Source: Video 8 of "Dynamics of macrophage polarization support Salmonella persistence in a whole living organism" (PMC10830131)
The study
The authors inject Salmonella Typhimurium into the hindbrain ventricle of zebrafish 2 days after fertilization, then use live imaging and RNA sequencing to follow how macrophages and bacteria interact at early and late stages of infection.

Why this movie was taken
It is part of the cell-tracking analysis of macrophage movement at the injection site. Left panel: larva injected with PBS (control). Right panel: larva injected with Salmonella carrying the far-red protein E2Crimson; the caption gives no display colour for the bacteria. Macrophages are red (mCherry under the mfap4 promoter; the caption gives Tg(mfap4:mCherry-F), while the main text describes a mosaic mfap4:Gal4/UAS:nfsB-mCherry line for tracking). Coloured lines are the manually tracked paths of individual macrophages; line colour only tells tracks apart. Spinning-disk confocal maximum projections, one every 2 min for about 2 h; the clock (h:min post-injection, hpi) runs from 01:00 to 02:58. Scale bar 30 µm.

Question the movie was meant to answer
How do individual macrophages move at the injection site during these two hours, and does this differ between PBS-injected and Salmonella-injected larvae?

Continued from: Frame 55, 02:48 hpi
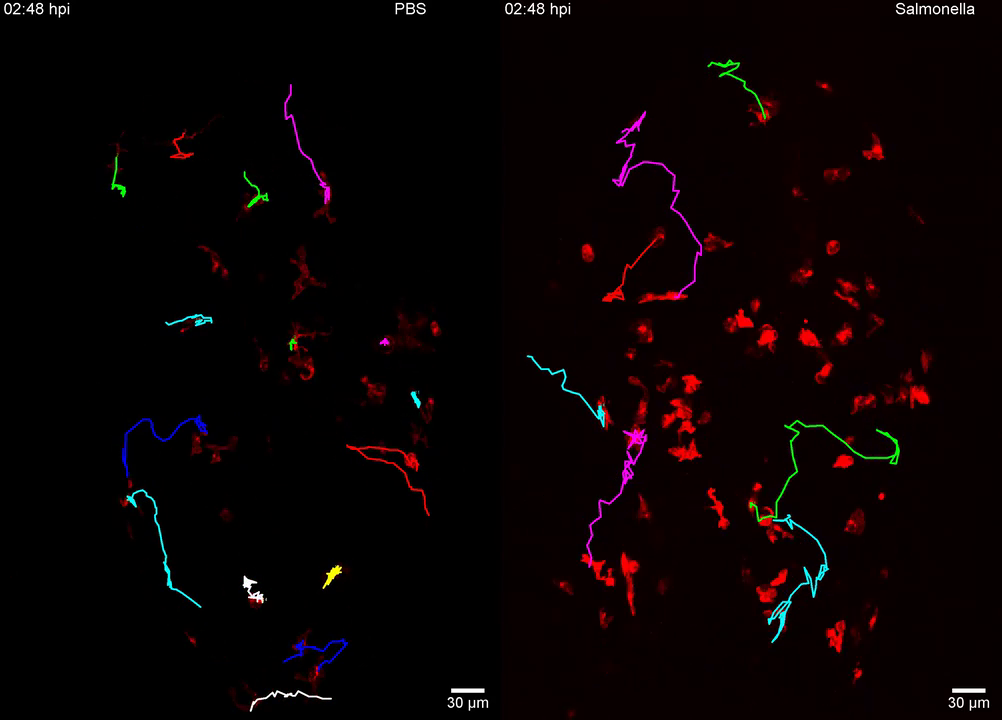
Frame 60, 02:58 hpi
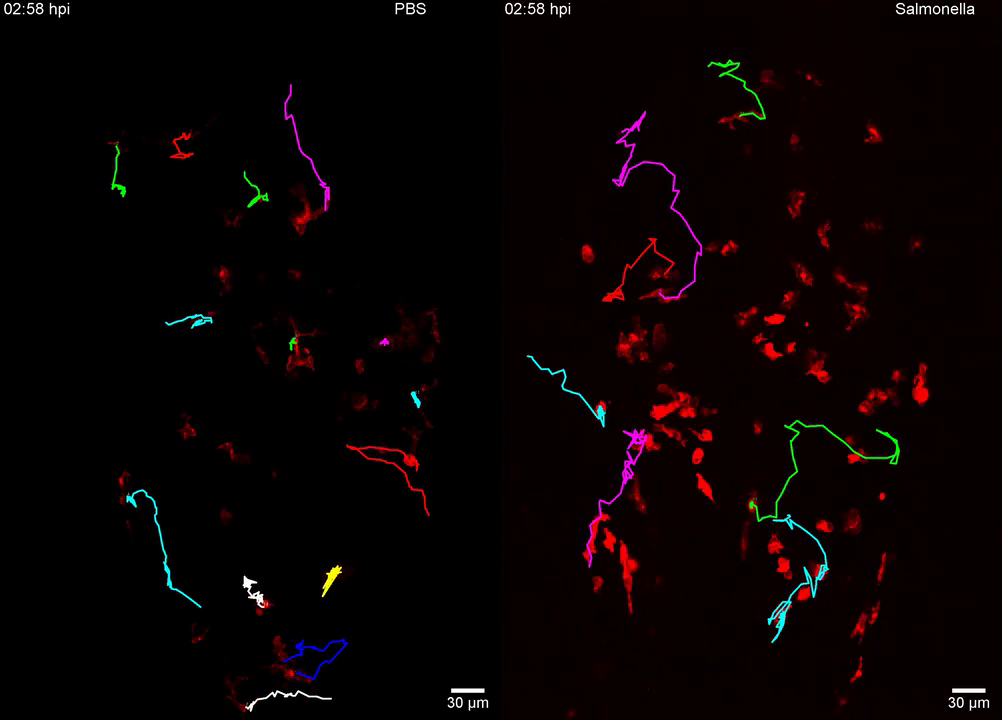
Macrophages in the infected larva end the movie still motile and still reassembling their midline cluster. The cluster condenses, briefly surrounds a dark space at 02:52, then spreads sideways, with several compact or slender cells outside it by 02:58. The space could be a gap between cells or a curled macrophage; with no bacteria identifiable, engulfment cannot be claimed. A second loose group appears nearby, toward the flank, while the far flank column draws out into slender cells. The cell that left the flank turns back about 35 µm, and the curved runner advances only about 15-20 µm more, consistent with shifting cues or spontaneous repolarization.

PBS macrophages mostly remodel in place or move 10-20 µm, though an untracked branched cell appears to elongate and move up beside a tracked one. The dense group is now faint and sparse.

Across these two hours, both larvae show searching, runs and reversals, but the typical tracked cell in the infected larva covers ground about four times as fast (median near 3 versus 0.6 µm/min along the drawn paths). The central strip's share of infected-larva macrophage area roughly doubles, from a fifth to nearly two fifths, with little change in total area, so movement from the flanks inward accounts for more of the change than net arrival. Gathering is recurrent and reversible. This suggests heightened motility with a loose inward bias; nothing here reports activation, and one larva per condition cannot establish a general effect.

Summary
Macrophages survey the injection site by crawling, probably through actin-driven protrusion and rear contraction, and presumably bias their movement toward injury, bacterial or chemokine cues. At 01:00 the infected larva already shows about three times the labelled macrophage area, with many compact cells, whereas many PBS cells are slender and branched. By 01:12 several infected-larva cells travel about 3-7 µm/min; one reaches roughly 11 µm/min by 01:28 after looping locally, so a single cell can switch from search to a run. Cells leave the flanks for the middle: the central strip's share of macrophage area rises from about 20% at the start to about 34% by 01:50 and 39% by the end, while total area changes little. A midline chain forms by 02:22, splits, and regroups nearby by 02:38; it is still rearranging at 02:58. Flank groups also pack and loosen repeatedly.

PBS macrophages use the same repertoire. Many remodel in place, but some run: one path exceeds 200 µm by 02:02, another cell reverses at about 02:00, and a third reaches roughly 10 µm/min at 02:30-02:34. The dense group keeps its position but loses more than half of its bright area, mostly after 02:00, through dispersal or a depth shift. Bacteria, uptake and killing cannot be identified.

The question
The movie answers this partly. Individual macrophages in both larvae alternate between local searching, directed runs, pauses and reversals. The typical tracked cell moves farther in the infected larva: along the drawn paths, median speed is about 3 µm/min there and 0.6 µm/min with PBS. Retraced stretches are hidden and some tracks could not be measured, so these are rough minimum values. The ranges overlap: the longest PBS path at 02:02 and the fastest PBS run rival infected ones, so infection appears to make sustained movement more common rather than raise top speed. Infected-larva cells drift inward overall, but no common target is evident, because many reverse or run along the flank. One larva per condition, manual selection, track losses in crowded areas, possible mosaic labelling, a brighter display of the infected panel and flattened depth prevent firm conclusions about average speed, directionality or recruitment.

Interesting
1. Macrophage groups form and dissolve within minutes in the infected larva, and the midline gathering point shifts (02:22-02:38). This could reflect short-lived bacterial or chemokine cues: in the study's early movie with visible bacteria, Salmonella are scattered through the ventricle, so there may be many small targets. In its 4-day movie, infected macrophages instead form a large cluster that persists for the whole recording. I am fairly confident of the rearrangement, not its cause. Three-dimensional imaging with visible bacteria and a chemokine-receptor block would test it, and would exclude overlap.

2. Cells switch between search and runs in both larvae (01:28 and 02:22), and top run speeds are alike. Infection may raise the fraction of time spent running rather than create a new behaviour. Confidence is high for switching, moderate for more running in this infected larva, low for a general effect. Fitting two-state models to tracks from many larvae, including heat-killed bacteria, would test this.

3. Infected-larva macrophages are often compact by 01:00, yet compact cells can crawl, and a PBS cell rounds and respreads (01:40-02:02). In uninfected zebrafish embryos macrophages also cycle through round to elongated forms within 30 min (PMC8115330). Shape may therefore report adhesion or tissue confinement more than activation. This is moderately supported. Tracking shape and speed alongside actin and tnfa reporters would separate these possibilities.

